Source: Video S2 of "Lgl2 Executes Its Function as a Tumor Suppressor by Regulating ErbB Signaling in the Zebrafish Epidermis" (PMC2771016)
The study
The authors examine what the cell polarity gene lgl2 does in the skin of zebrafish larvae, comparing pen/lgl2 mutants with wild-type siblings by live imaging, antibody staining, gene expression profiling, cell transplantation and inhibitor treatment.

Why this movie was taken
It is the mutant half of a pair with a wild-type movie of the same length. It shows a living lgl2 -/- larva at 5 days post fertilization, carrying tg(ΔNp63::Gal4,UAS::GFP). This transgene makes GFP in basal epidermal cells, so brightness reports GFP in those cells; it does not mark a particular structure inside them. Single greyscale panel, 90 frames. The caption gives a 90-minute time-lapse and '20×1-min interval', most likely a 20× objective and one frame per minute, played at 10 frames per second. No clock or scale bar is visible in the first and last frames, and the body region is not stated.

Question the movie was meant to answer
What do the shape, outline and position of basal epidermal cells do over time in a larva lacking lgl2 function?

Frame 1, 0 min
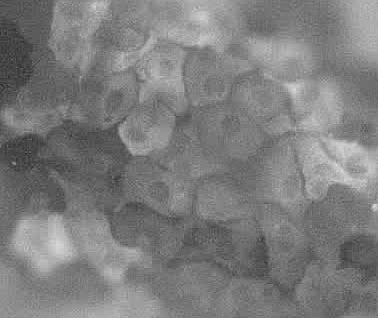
The basal epidermal cells form the lower layer of a larval skin that is normally two cells thick, beneath the outer periderm. In wild-type larvae, they fit together as a polygonal sheet, held to their neighbours by cadherin junctions and to the basement membrane by hemidesmosomes. Lgl belongs to the basolateral polarity machinery that opposes aPKC; in zebrafish skin it lines the basolateral side of periderm cells and the apicolateral side of basal cells (PMC6975926). Earlier work on *penner* mutants found that hemidesmosomes fail to form and the epidermis overgrows (PMC6503998). The movie asks whether basal cells without Lgl2 still hold their shape and place, or whether they loosen, extend protrusions and move.

At the start, the mutant layer is partly epithelial and partly disordered. Central cells still abut as polygons along narrow GFP-poor borders, many with a dimmer patch that is probably the nucleus. Elsewhere cells are angular or tapered, and a thin process curves from a weakly labelled cell beside a GFP-poor area. That area could be a gap, or cells expressing little GFP, since expression varies strongly between neighbours. Several bright cells are blurred, so they lie at another depth, as expected if the tissue is piled up, though body curvature would do the same. One frame cannot show whether the tapered shapes are motile.

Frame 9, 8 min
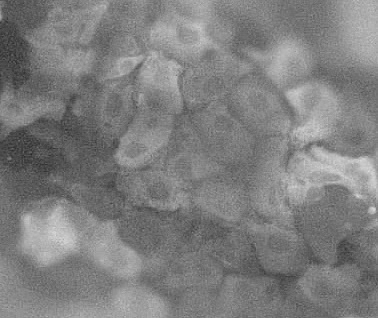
The mutant basal cells are remodelling their shapes within minutes, so at least some of the angular and tapered forms are dynamic. Neighbours change in different ways, which whole-larva drift cannot explain. Two bright cells abut at the centre. The lower one goes from a compact polygon to an elongated body with a broad, rounded front, and its probable nucleus travels with that front; its border with the upper cell blurs, so the two probably overlap.

The blurred bright cell carries a faint, pointed flap at 2-3 min, probably a thin lamella, and the cell beside it loses its forked end and rounds up by about 4 min. The thin process next to it fades out, either withdrawn or out of focus.

The bright pair on the opposite side becomes an arch over a GFP-poor, smoothly rounded neighbour, while its far edge turns ragged and the dark seam to the next bright cell widens. Actin-driven protrusion, with contraction elsewhere in the cell, would work at this speed, and weak hemidesmosome anchorage would probably permit it. Most central cells still stay in contact, so this is local reshaping and short displacement, not yet wholesale dispersal.

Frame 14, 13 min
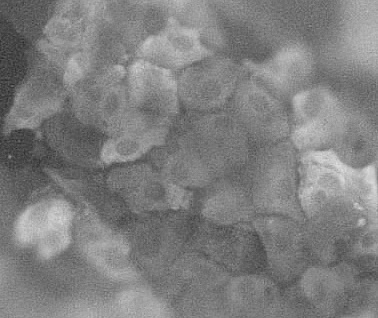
The mutant basal cells keep changing shape but also keep re-forming contacts, so they behave as a motile, still-cohesive group. The lower bright cell's front goes from rounded to angular, spreading sideways toward a weakly labelled neighbour, while its border with the upper bright cell sharpens and leaves a probable nucleus on each side.

The elongated cell at the dark edge becomes a taller, angular one, mostly between 10 and 11 min; beside it, a smooth-edged, weakly labelled cell appears. Part of the GFP-poor area is therefore cell, not gap, though a small focus change may have helped reveal it. The tapered process is also distinct again, so it need not have been withdrawn. The blurred bright cell beside it keeps a faint, arched fringe that could be a lamella or a dim cell behind it.

On the opposite side, the bright arch fills into a block as a dim, bright-rimmed lobe creeps over its GFP-poor neighbour at 10-11 min, and the block shows two probable nuclei from then on. Protrusion with weak basal anchorage would explain this, but adhesion strength is not visible here.

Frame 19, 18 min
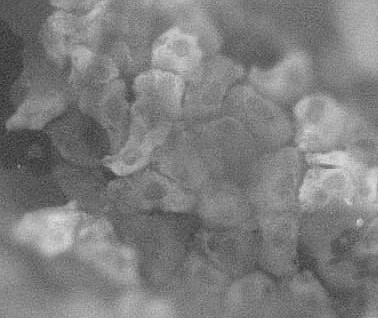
The mutant basal cells are now loosening along particular borders while staying attached along others. A dark cleft opens between the upper bright central cell and its neighbour toward the GFP-poor area at 14-15 min, then persists, widening locally by 18 min. As it opens, that neighbour narrows into a spindle around its probable nucleus. The lower central cell also draws out into a slim body with a bright, irregular foot against the GFP-poor cell.

Elsewhere, the crescent-shaped cell above them pulls in its side points and compacts, while the rounded bright cell beside the out-of-focus margin grows a pointed projection by 18 min. A slit also divides the bright block on the opposite side, separating an outer band from the rounded cell that holds both probable nuclei.

Uneven actomyosin contraction with local protrusion could do this, with weak junctions yielding under tension. The clefts could instead hold GFP-poor cells, and neither force nor adhesion is labelled.

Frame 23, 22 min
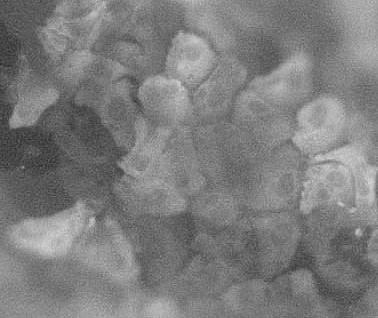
The mutant basal cells are protruding while exchanging contacts: borders open and close within minutes while the group stays together. The clearest protrusion is on the bright cell beside the out-of-focus margin, which stretches into a wedge by 20-21 min. Its tip carries a faint, frayed fringe from about 19 min that changes every minute and reaches over its neighbour, as a ruffling lamella would.

In the central pair, the upper cell draws in its base and rounds into a scalloped dome, mostly between 20 and 22 min. The lower one loses its bright, curved foot and shortens, leaving two prongs pointing back toward its partner. These look more like retraction remnants than new protrusions, though either is possible. The dark seam beneath its foot closes, while the cleft beside the upper cell persists, so separation is local and partly reversible.

On the opposite side, the slit becomes a curved border around the rounded cell, which its neighbour appears to wrap. Cycles of actin protrusion and actomyosin contraction on poorly anchored cells would probably produce this, but focus shifts may exaggerate the fading of the foot.

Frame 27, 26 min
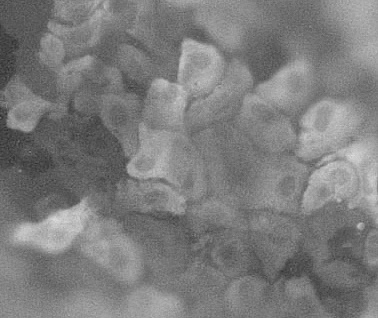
The mutant basal cells keep cycling between spreading and rounding up, and their borders open again where they had just closed. The lower central cell fills the space between its two prongs and presses broadly against its partner, while its sharp side tip blunts by 25-26 min. My earlier reading of the prongs as retraction remnants is therefore weakened: they may have been the edges of a spreading or partly out-of-focus body. The seam beneath this cell reopens at 25-26 min, as the cleft beside its upper partner narrows. That partner becomes a taller block, and the bright cell beyond it gains a sharp corner.

Beside the out-of-focus margin, the bright wedge narrows at its outer end but keeps its pointed, fringed tip, a faint rounded lobe bulges from its flank by 26 min, and its neighbour compacts into an oval.

Such unsynchronised changes suggest local actomyosin control in each cell, with junctions that probably yield and re-form. Sharper nuclei indicate a focus shift, which may exaggerate the new seam, though not the opposite changes in adjacent cells.

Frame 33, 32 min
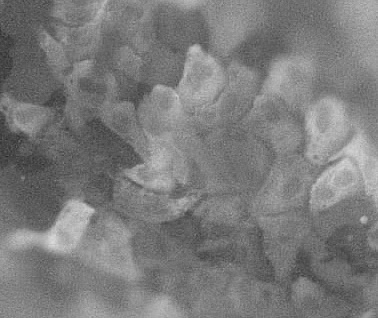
The mutant basal cells continue to protrude and then pull the protrusions in. Beside the out-of-focus margin, the wedge's pointed tip still carries its faint, frayed fringe, broadest at 28-29 min and probably a thin lamella. The fringe fades as the tip becomes a blunt, squared end by 31-32 min. The opposite end thins to a stalk with a blurred bulb, as if the cell body contracted while that end stayed attached, though part of it lies out of focus. The neighbouring oval becomes angular.

The lower central cell keeps its rounded side tip until about 29 min, then draws it into a sharp point by 31-32 min. The weakly labelled cell beneath it bends into a crescent with an irregular, elongated end. Another weakly labelled cell, on the far side of the group, rounds up at 27-29 min and then tapers again, so these shapes are reversible.

Actin protrusion alternating with contraction, on weak basal anchorage, probably drives this. The cells reshape far more than they travel, and most still touch neighbours.

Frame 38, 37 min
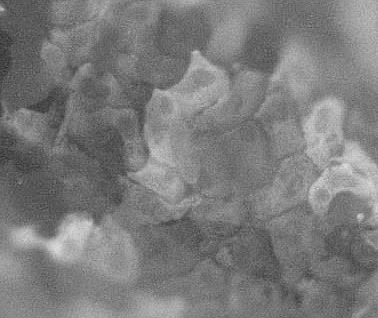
The mutant basal cells reverse several recent shapes, so their outlines fluctuate more than they progress in one direction. Beside the out-of-focus margin, the wedge's squared end rounds off from 34 min and its triangular neighbour becomes oval, as if the protrusive edges had been drawn in. The wedge also blurs by 36-37 min, so focus may add to its rounding. On the opposite side, the bright cell with two probable nuclei flattens at 33-34 min, then bends into an arch around its smooth, GFP-poor neighbour, repeating the arrangement seen at 8 min.

In the centre, the notch between the two upper bright cells becomes a continuous concave margin with pointed corners, suggesting spreading contact under tension. The weakly labelled cell beside them exchanges its tapered end for a rounded lobe pressed against the group. Farther away, a tapered cell broadens into the dark space beside it.

Local protrusion and contraction, with junctions still holding, probably explain this; contacts extend even as shapes change.

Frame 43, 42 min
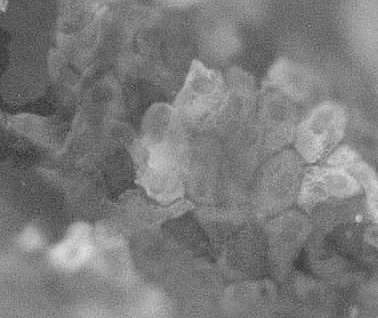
The mutant basal cells show both shrinking and spreading edges in this interval, and one cell's stretched connection thins almost to nothing. Beside the out-of-focus margin, the stalk between the bright wedge and its bulb fades from 39 min until the two look separate at 42 min, while the cell body rounds around its probable nucleus. The stalk may have snapped, retracted or left focus, or the bulb may always have been another cell. Toward the dark edge, a weakly labelled cell's thin, bright margin meets the tip of its neighbour at 38-40 min and stays joined, so contacts also form.

In the centre, the concave margin I read as spreading contact was short-lived: it becomes a notch as the shoulder cell rounds into a dome. The lower bright cell loses its sharp side tip by about 40 min, and a frilled margin appears toward the GFP-poor area, suggesting lamellar spreading, perhaps over the weakly labelled neighbour, whose outline disappears there.

On the opposite side, the arch flattens into a block. Its two probable nuclei have stayed in one outline for about 30 min, so it is a binucleate cell or two that move together. Local protrusion and contraction on weak anchorage still probably explain this, as most contacts persist.

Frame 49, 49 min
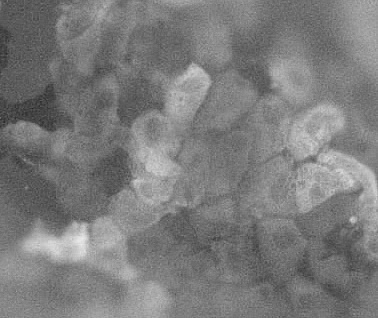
The mutant basal cells are regaining some contacts while withdrawing elongated ends. Beside the out-of-focus margin, the bulb and bright cell body are linked again from 46 min, and by 49 min the link is a broad bridge, with a small point rising from the bulb. This weakens my idea that the stalk snapped: it may have left focus, or two cells may have come into contact.

Several tapers shorten together. The weakly labelled cell beneath the central group loses its pointed arm and rounds up against the group. Two other tapered cells, one toward the dark edge and one on the opposite side, become an oval and a polygon, mostly between 44 and 46 min. The upper bright cell narrows into a rod as its weakly labelled neighbour broadens into a diamond. Weakly labelled cells inside the group, drawn into narrow parallel columns at 44-46 min, broaden again by 48-49 min, so the interior deforms too.

By 49 min, the lower bright body resolves into two outlines with a brighter patch between, probably overlapping cells whose GFP adds up. Local contraction and protrusion, with weak basal anchorage allowing overlap, would explain this.

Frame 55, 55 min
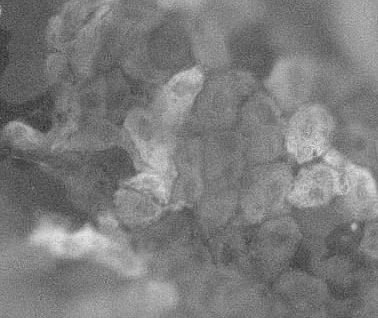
The mutant basal cells are rounding up in several places while others are drawn into points, and contacts loosen between them. Beneath the central group, the spread, weakly labelled cell compacts into an oval, mostly between 53 and 55 min. A dark seam then separates it from the bright cell above, which sharpens into a wedge. The brighter patch between the two central outlines shrinks, as expected if overlapping cells slid apart, though focus could also alter it. A weakly labelled cell sends a fine, tapered process across the GFP-poor area toward the dark edge, clearest at 50-53 min and reduced to a thin line by 55 min, the most slender extension so far.

On the opposite side, the tilted bright cell becomes rounder, the one beneath loses its concave edge and becomes oval, and the arch's long arm shortens into a block. Beside the out-of-focus margin, the bright cell and its neighbour merge into one blurred streak, leaving a small knob toward the central group; the lost border is probably overlap or defocus rather than fusion.

Cortical contraction exceeding weak basal anchorage would probably round these cells, but their neighbours still limit dispersal.

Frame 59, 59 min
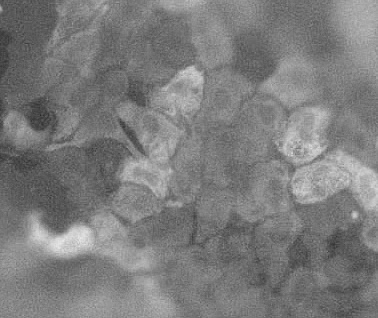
The mutant basal cells are coming apart along several borders while contacts tighten elsewhere. A slit appears by 56 min between the middle bright cell and the weakly labelled cell on its GFP-poor side, then widens into a lens that stays pinched at both ends. It becomes darker than the nearby GFP-poor cells, so it is probably a real gap, with adhesion yielding between two points that still hold. The weakly labelled cell is left as a thin strip alongside it, as if stretched. Toward the dark edge, the bright cell and its neighbours close around a round, equally dark opening by 57-58 min, and a curved crack appears beside it.

Below, the seam I described at 55 min narrows as the oval cell becomes angular and presses against the bright cell, which broadens from a wedge. On the opposite side, the rounded bright cell also turns angular, so the rounding was temporary.

Beside the out-of-focus margin, the blurred streak resolves into a bright, U-shaped cell and a dimmer rounded one that grows from the knob, supporting overlap or defocus over fusion. Uneven contraction pulling on patchy junctions would probably explain the gaps.

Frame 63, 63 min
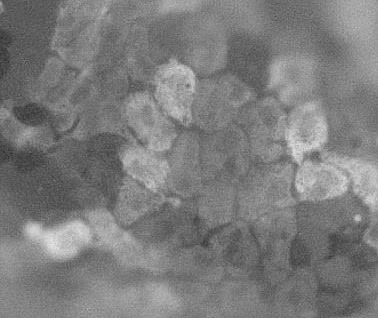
The mutant basal cells are closing the gap that opened at 56 min, so even a real break between neighbours can be temporary. The slit narrows steadily from 60 min and is a short, fine line by 63 min, as the middle bright cell plumps into a smooth oval and the stretched strip beside it is no longer distinct. Probably the cell spread back and adhesion re-formed as tension eased, though a focus shift may hide part of the slit. The round opening toward the dark edge only flattens, and the crack beside it persists, so closure is local.

Other cells contract meanwhile. The upper bright cell rounds into a teardrop with its tail pointing into the group, outlined by a dark seam. On the opposite side, the angular bright cell becomes round and meets its neighbour only through a narrow stalk, so its remaining contact seems to hold while its body pulls in. Beside the out-of-focus margin, the U-shaped cell's arm shortens into a knob, mostly at 61-62 min, while its dimmer neighbour elongates.

Cortical contraction against patchy attachments would probably give these tails and stalks.

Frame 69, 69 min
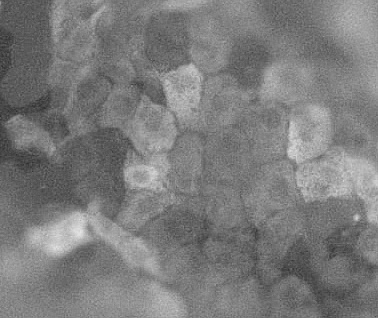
The mutant basal cells are switching from rounded, loosely tethered shapes back to broad contacts. On the far side of the group, the round bright cell's stalk widens from 65-66 min into a full border with its neighbour, which becomes a ragged block by 69 min as the seam beyond it fades. The stalk was therefore probably a surviving adhesion from which contact spread again. The slit beside the middle bright cell shows once more at 65-66 min and is no longer distinct by 69 min, so that border yielded and resealed twice.

The upper bright cell's tail thins, then fills out into a blunt base, while a dark wedge, either gap or unlabelled cell, opens at its shoulder. The lower bright cell develops a bright ring inside a fainter square outline from 66 min. This could be a thick perinuclear region above a spread margin, or a small cell overlapping another.

Beside the out-of-focus margin, the knob broadens into the bright cell's body, and its dimmer neighbour slims into a rod with a small point by 68-69 min. Local protrusion and contraction on weak anchorage probably drive these changes; defocus blurs some central borders.

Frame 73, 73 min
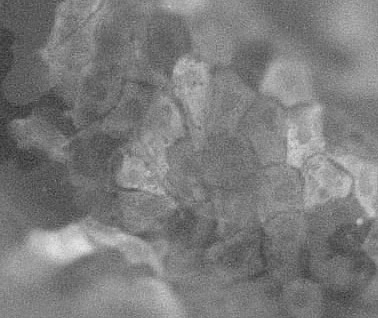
The mutant basal cells swing back from broad contacts toward stretched shapes and reopened borders. The lower bright cell stays a compact ring until 71 min, then gives way by 73 min to a broader, dimmer, granular patch with a ragged side. The ring's nucleus stays in a compact lobe at one end of that patch, so the patch could be the cell's own thin sheet or a second cell's base lying against it; focus also shifts. A dark seam opens beneath it from 72 min.

The upper bright cell pinches at a waist at 71 min, then draws its base into a long tail along a cleft beside the middle bright cell, as if contracting while its tip stays attached. On the opposite side, the rounded cell becomes narrow with concave edges, suggesting tension between anchored corners. The block below it becomes a distinct polygon, with a dark border separating it from the arm, so the loss of that seam at 69 min was temporary or due to focus.

Beside the out-of-focus margin, the bright cell and the rod flatten into an arched band as the small point shortens. Uneven contraction on patchy adhesions probably explains this.

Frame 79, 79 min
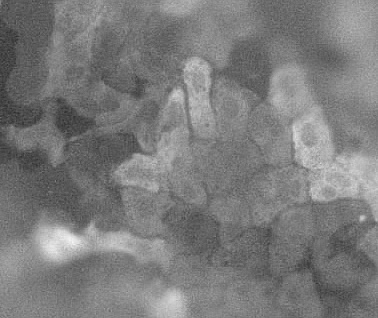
The mutant basal cells are drawing out arms and slender bodies while contacts elsewhere close up, so anchoring and contraction still differ from cell to cell. The tapered cell toward the dark edge becomes star-shaped from about 75 min, with a thin strand still reaching the group, as expected if it contracts between a few adhesions. One dark space it frames grows about fourfold from 75 to 79 min, so a real opening is probably widening there.

The upper bright cell's tail fills out into a broad, ragged body by 76 min, then the whole cell narrows into a blunt rod by 79 min, so the tail was transient. Its middle neighbour sharpens along the same cleft. The lower bright cell rounds up at 75 min, and a dark line separates it from the granular patch, which continues into the middle cell and so was probably that cell's base. It then spreads toward the GFP-poor area as the seam beneath it closes.

On the opposite side, the concave cell swells into a leaf shape at 76 min and meets the blurred cell above. The polygon below loses its border with the arm, through overlap or defocus, but keeps its two probable nuclei. Actin protrusion and contraction on patchy anchorage probably explain this.

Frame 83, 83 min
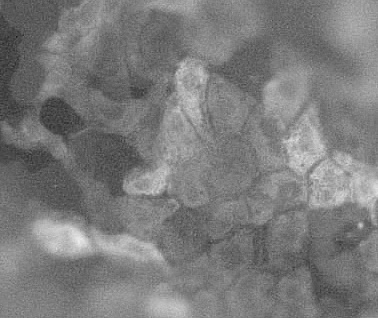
The mutant basal cells are linking up across the GFP-poor area while borders open elsewhere. The star-shaped cell toward the dark edge swings its blunt arm inward and meets a faint band at 80-81 min, making a continuous strand to the weakly labelled cells below the central group by 82-83 min. It may have extended the arm, or joined a neighbour already lying there at low GFP; the faint patch at 79 min favours the second. Behind the arm, the dark opening rounds out and nearly doubles in area, so the same cell gains contact on one side while a space widens on the other.

The lower bright cell contracts into a small oval by 81 min, and a seam reopens beneath it, thinning again by 83 min. Above, the middle cell broadens into a triangle as the upper cell's base tapers, so their cleft becomes a fine oblique line.

On the opposite side, the leaf-shaped cell becomes a sharp-cornered diamond and dark seams reappear on both sides of it. Beside the out-of-focus margin, the band resolves into an oval and a spindle in contact, and the oval carries a faint, scalloped fringe, probably a lamella. Contraction between patchy adhesions, with local protrusion, probably drives these changes.

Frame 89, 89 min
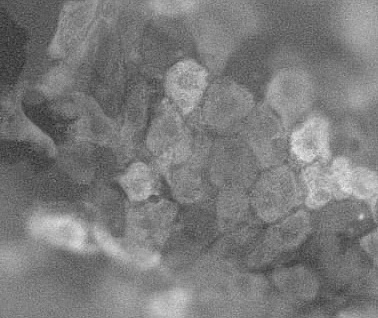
The mutant basal cells end the movie still trading contacts: several pull in their extensions and round up. The lower bright cell sends an arm to the middle cell at 84 min, which thickens by 86 min, then withdraws it at 88-89 min, leaving a compact, many-pointed cell. The space on its inner side widens from about 85 min, with only fine links beneath, as if it contracts against a few remaining adhesions. The upper bright cell draws its long base into a rounded teardrop, while the cell below becomes polygonal.

Toward the dark edge, the strand I described at 83 min no longer looks continuous by 84 min, so that link was brief or only overlap. The dark opening behind it peaks at about 85 min, then elongates and loses about a quarter of its area by 89 min. Weakly labelled cells gradually become visible in the GFP-poor area by spreading or refocusing. The oval beside the out-of-focus margin keeps its faint fringe, with a rounded lobe at 87 min. On the opposite side, the diamond rounds and an upright leaf-shaped cell tilts into a long spindle.

Over 90 minutes, cells deform repeatedly without clear group dispersal, consistent with protrusion and contraction on weak anchorage.

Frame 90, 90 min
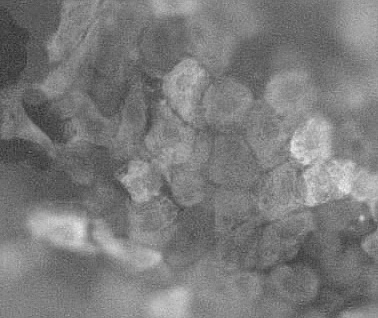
The mutant basal cells are still remodelling in the movie's last minute, so they have not settled into a stable sheet. The small dark opening beneath the star-shaped lower bright cell is lost as that cell meets its neighbour below, and a dimmer margin now partly fills the space on its inner side. This is probably thin lamellar spreading, so the contraction I described at 89 min was already being offset, though a slight focus change may contribute.

The upper bright cell extends its base again along a fine dark border. On the opposite side, the notched bright cell smooths into an oval while the lobes below it form a broader block. Beside the out-of-focus margin, the seam between the oval and the spindle becomes clearer, supporting two cells.

Actin protrusion and cortical contraction on weak anchorage would probably act this fast, but one minute cannot show whether the new contacts last.

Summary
Basal epidermal cells normally form a polygonal sheet, gripping neighbours through cadherin junctions and the basement membrane through hemidesmosomes. Other work reports that *penner* mutants lack hemidesmosomes, and that their basal cells have reduced E-cadherin localization (PMC6503998). In this mutant, the layer begins partly polygonal and partly disordered. Cells then reshape within minutes, out of step with each other.

By 8 min, bright cells elongate and arch; at 14-15 min, a cleft opens beside a central cell. A cell beside the out-of-focus margin carries a frayed fringe, probably a lamella, from about 19 min, until its tip turns blunt by 31-32 min; fringes return there late in the movie. Contacts also reverse: a slit, probably a real gap, opens by 56 min, almost closes by 63 min, shows again at 65-66 min and is indistinct by 69 min, while a stalk-like contact at 63 min broadens. A dark opening toward the dark edge grows from 75 to 85 min, then shrinks. Contacts still change at 90 min.

Actin protrusion and cortical contraction on weak anchorage probably drive this, but neither force nor adhesion is labelled.

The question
The movie answers the descriptive question. Basal cells in this mutant repeatedly change outline, extend and withdraw processes, and exchange contacts; the 19-32, 56-69 and 75-89 min intervals are the most informative. Positions shift locally, but the group does not clearly disperse, so this is motile behaviour without demonstrated long-range migration.

The paired wild-type movie looks static by comparison. After alignment, its brightness pattern 40 min apart still correlates at 0.89 (0.78 with noise added to match this movie), against 0.19 here, and the longer 240-minute pair differs in the same way. This supports dependence on lgl2, but with two larvae of each genotype it needs more animals and a rescue. Focus changes, overlap and uneven GFP lower the mutant value somewhat and leave some links and gaps uncertain.

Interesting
1. Gaps reseal and narrow contacts broaden again (56-69 min). Junctions may therefore yield without being lost, keeping motile cells together. I am moderately sure of the reversals, less of the mechanism. Confocal stacks with tagged E-cadherin and a membrane marker, plus laser cuts to measure tension, would test it.

2. Weakly labelled cells inside the group deform too: some become narrow columns at 44-46 min and a tile of polygons by about 62-66 min. Motility is therefore not limited to cells beside GFP-poor spaces, though a sharper focus helps the later tile stand out. Confidence is moderate. Uniform membrane labelling, with tracking of neighbour number, would show whether the cells swap neighbours or only change shape.

3. Bright cells repeatedly arch around a smooth, GFP-poor neighbour (8, 37 and 49 min). A wild-type movie also shows a bright cell notched around a round dark neighbour, but there the notch stays fixed. The neighbour could be a low-expressing basal cell or another type, such as an ionocyte, acting as a stable obstacle; its identity is a guess. Staining the same larva for p63 and ionocyte markers after imaging would identify it.

